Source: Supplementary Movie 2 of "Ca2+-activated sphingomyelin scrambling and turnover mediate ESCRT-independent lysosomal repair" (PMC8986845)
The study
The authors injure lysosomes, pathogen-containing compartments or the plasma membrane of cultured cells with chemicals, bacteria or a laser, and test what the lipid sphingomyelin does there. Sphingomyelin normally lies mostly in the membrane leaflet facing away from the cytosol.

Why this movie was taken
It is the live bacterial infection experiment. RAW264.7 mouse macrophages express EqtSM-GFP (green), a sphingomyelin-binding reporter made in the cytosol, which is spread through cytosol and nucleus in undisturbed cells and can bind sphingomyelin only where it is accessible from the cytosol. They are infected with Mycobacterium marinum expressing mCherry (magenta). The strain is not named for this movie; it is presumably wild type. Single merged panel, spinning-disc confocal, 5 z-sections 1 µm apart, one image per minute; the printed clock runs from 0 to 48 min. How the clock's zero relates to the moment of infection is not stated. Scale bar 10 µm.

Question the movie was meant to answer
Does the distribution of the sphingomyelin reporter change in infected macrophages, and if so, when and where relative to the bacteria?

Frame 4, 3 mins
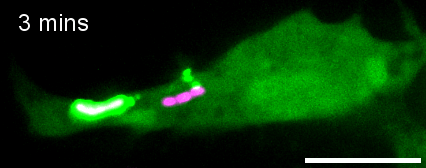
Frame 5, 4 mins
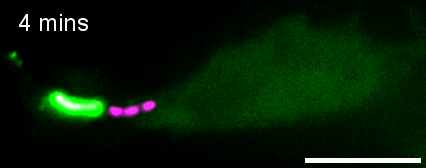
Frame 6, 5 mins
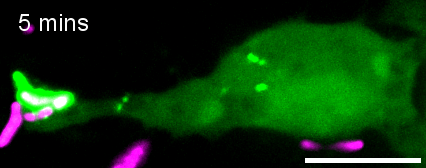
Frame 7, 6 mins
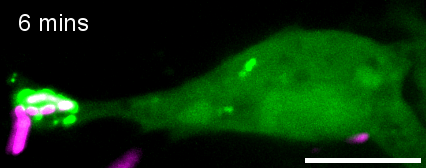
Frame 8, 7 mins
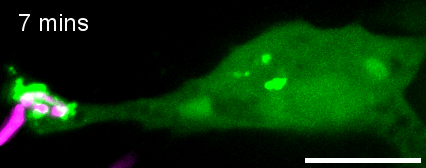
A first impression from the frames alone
Only the bacterium whose vacuole was labelled loses mCherry, lastingly, with a graded dim end. Seen: the rod was bright when bare at 1 min, drops in mCherry at about 4 min while sleeved, and stays dimmer than the adjacent chain to 48 min, across several focus changes. Around 9-22 min its cell-body end, the end stripped first, often looks dimmer than the tip-facing end. Inference: loss of the vacuole, or the host response to it, may have injured the bacterium, altered its cytoplasm (pH, leakage) or started septation into two unequal compartments. Tilt or persistent depth difference is the main alternative.

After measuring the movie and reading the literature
Labelled bacterium dims, but injury is unproven
One bacterium (1 of 1 that could be followed) whose surrounding membrane lit up became about a third dimmer than its neighbour, but it already had a dim thin end before the membrane lit up, and a change of depth in the image is a likelier cause than injury.

The test that would settle this, total mCherry through the depth of raw unsaturated stacks, cannot be run on this clipped movie, and nothing in it reports bacterial viability. Everything below rests on one coated Mycobacterium marinum rod, one uncoated neighbouring chain and one movie.

What is seen. The rod can be followed by its shape from before coating. Brightness in the saturated frames was estimated from the flanks, which recovered 99-109% of known values in a test. Both bacteria fade, the chain by about 35%, the rod more: its brightness relative to the chain falls from about 0.70-0.75 to about 0.50 by minutes 8-11. Over 20 frames from minute 10 to 43 the ratio shows no detectable further change. Green does not leak into the magenta channel, and a display offset does not remove the difference.

What fails. The graded end is not a consequence of coating: right-to-left brightness is 0.66 while the rod is bare and 0.55-0.81 without trend later.

What stays open is why the rod dims more. Depth is the likelier cause. The rod and chain respond oppositely to focus early on, and their later fluctuations are anticorrelated (rho -0.55, n=20). The conspicuous low at minute 4 falls in a frame where the whole cell dims by half and recovers. One uncoated bacterium falls nearly fivefold in a minute, with strong gradients and bright and dim compartments, and hardly widens, so the rod's width cannot tell.

Three measurements go against this reading. The thick half falls by a third between minutes 2 and 3, with the chain steady and just after the green coat arrives. The reduced ratio then lasts over 30 minutes through several reorientations. And the later focus jitter is only about 6%, far less than the loss. A real, brief leak is therefore not excluded.

In the only other infection movie, 0 of 2 reporter-positive Salmonella groups lost red signal; they were dim from the first frame, and both gained cytosol-exposure signal. That is another species.

The paper's figures of this experiment, 1e and 1f, and the text passages read do not measure bacterial brightness or survival. The nearest opened study tracks bacteria with a similar reporter, without reported dimming in the passages read; host-caused leakage is known for Francisella, and unequal growth for mycobacteria.

Conclusion: a modest, stable extra dimming of one rod is measurable; injury and new septation are not supported, and depth is the leading but untested cause.

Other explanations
1. Partial loss of mCherry through envelope damage when the vacuole is damaged. For: timing, lasting, only the rod, not bleed-through or display offset. Against: 1 rod; loss does not continue; gradient unchanged; 0 of 2 Salmonella groups dim. About 10%.
2. Photophysical or chemical change of mCherry (pH, oxidation). mCherry is only weakly pH-sensitive (established knowledge); M. tuberculosis holds its internal pH whatever the compartment (PMC9040869). About 5%.
3. Different bleaching rates. Against: extra loss is early, ratio then level. About 7%.
4. Residual fit error from clipping: at most 9%, too small alone. About 10%, mainly as a contributor.
5. New septation into unequal halves after coating. Against: the unequal halves are present in f2 before coating. About 3%; an older septum or polar asymmetry remains possible for the gradient.

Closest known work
Nearest opened: PMC7416114 (keyword passages). Same: cytosolic sphingomyelin reporter on bacterial vacuoles, 1-min live imaging, single-bacterium tracking. Differs: Salmonella and Shigella; the passages read do not report loss of bacterial fluorescence. Left as new, if real: a dimming of M. marinum timed to the coat, in 1 rod.
PMC9338265 (opened): guanylate-binding proteins breach Francisella with SYTOX uptake and expelled contents, so host-caused leakage of a bacterium is a known kind of event; not mycobacteria.
PMC12757022 (opened): M. marinum vacuole damage with an mCherry strain; no bacterial dimming in the passages read.
PMC9040869 (opened): M. tuberculosis keeps internal pH across compartments.
PMC3438161 (opened): mycobacteria grow unequally from the poles, relevant to unequal halves, though mCherry alone was diffuse.
PMC10476172 and PMC5871693: search listing only, not opened.

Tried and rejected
Bleed-through: rejected. Swapped identity in f2: rejected by shape. Display offset with equal bleaching: does not remove the excess at offsets 0, 30 or 80. Clipping: at most 9%. Rod width as a focus test: uninformative, as the uncoated control widens only 13-16% when it dims 2-5-fold. Cell-body GFP as a general focus proxy: its correlation with the rod was null (rho -0.09), but that run was contaminated. Rod-chain correlation in a check (+0.15) and its ratio slope: discarded, because in f40, 42 and 44 the script picked a chain bead as the rod; rerun correctly in a check. Fits where rod and chain touch (f32-36, 45-48) not used; rod right-third values in f6-7 are partly contaminated by the chain. f1 rod and chain merged in a check, and a check fits on clock text, discarded. Salmonella red is partly clipped, and box sums in a check change as bacteria move or grow.

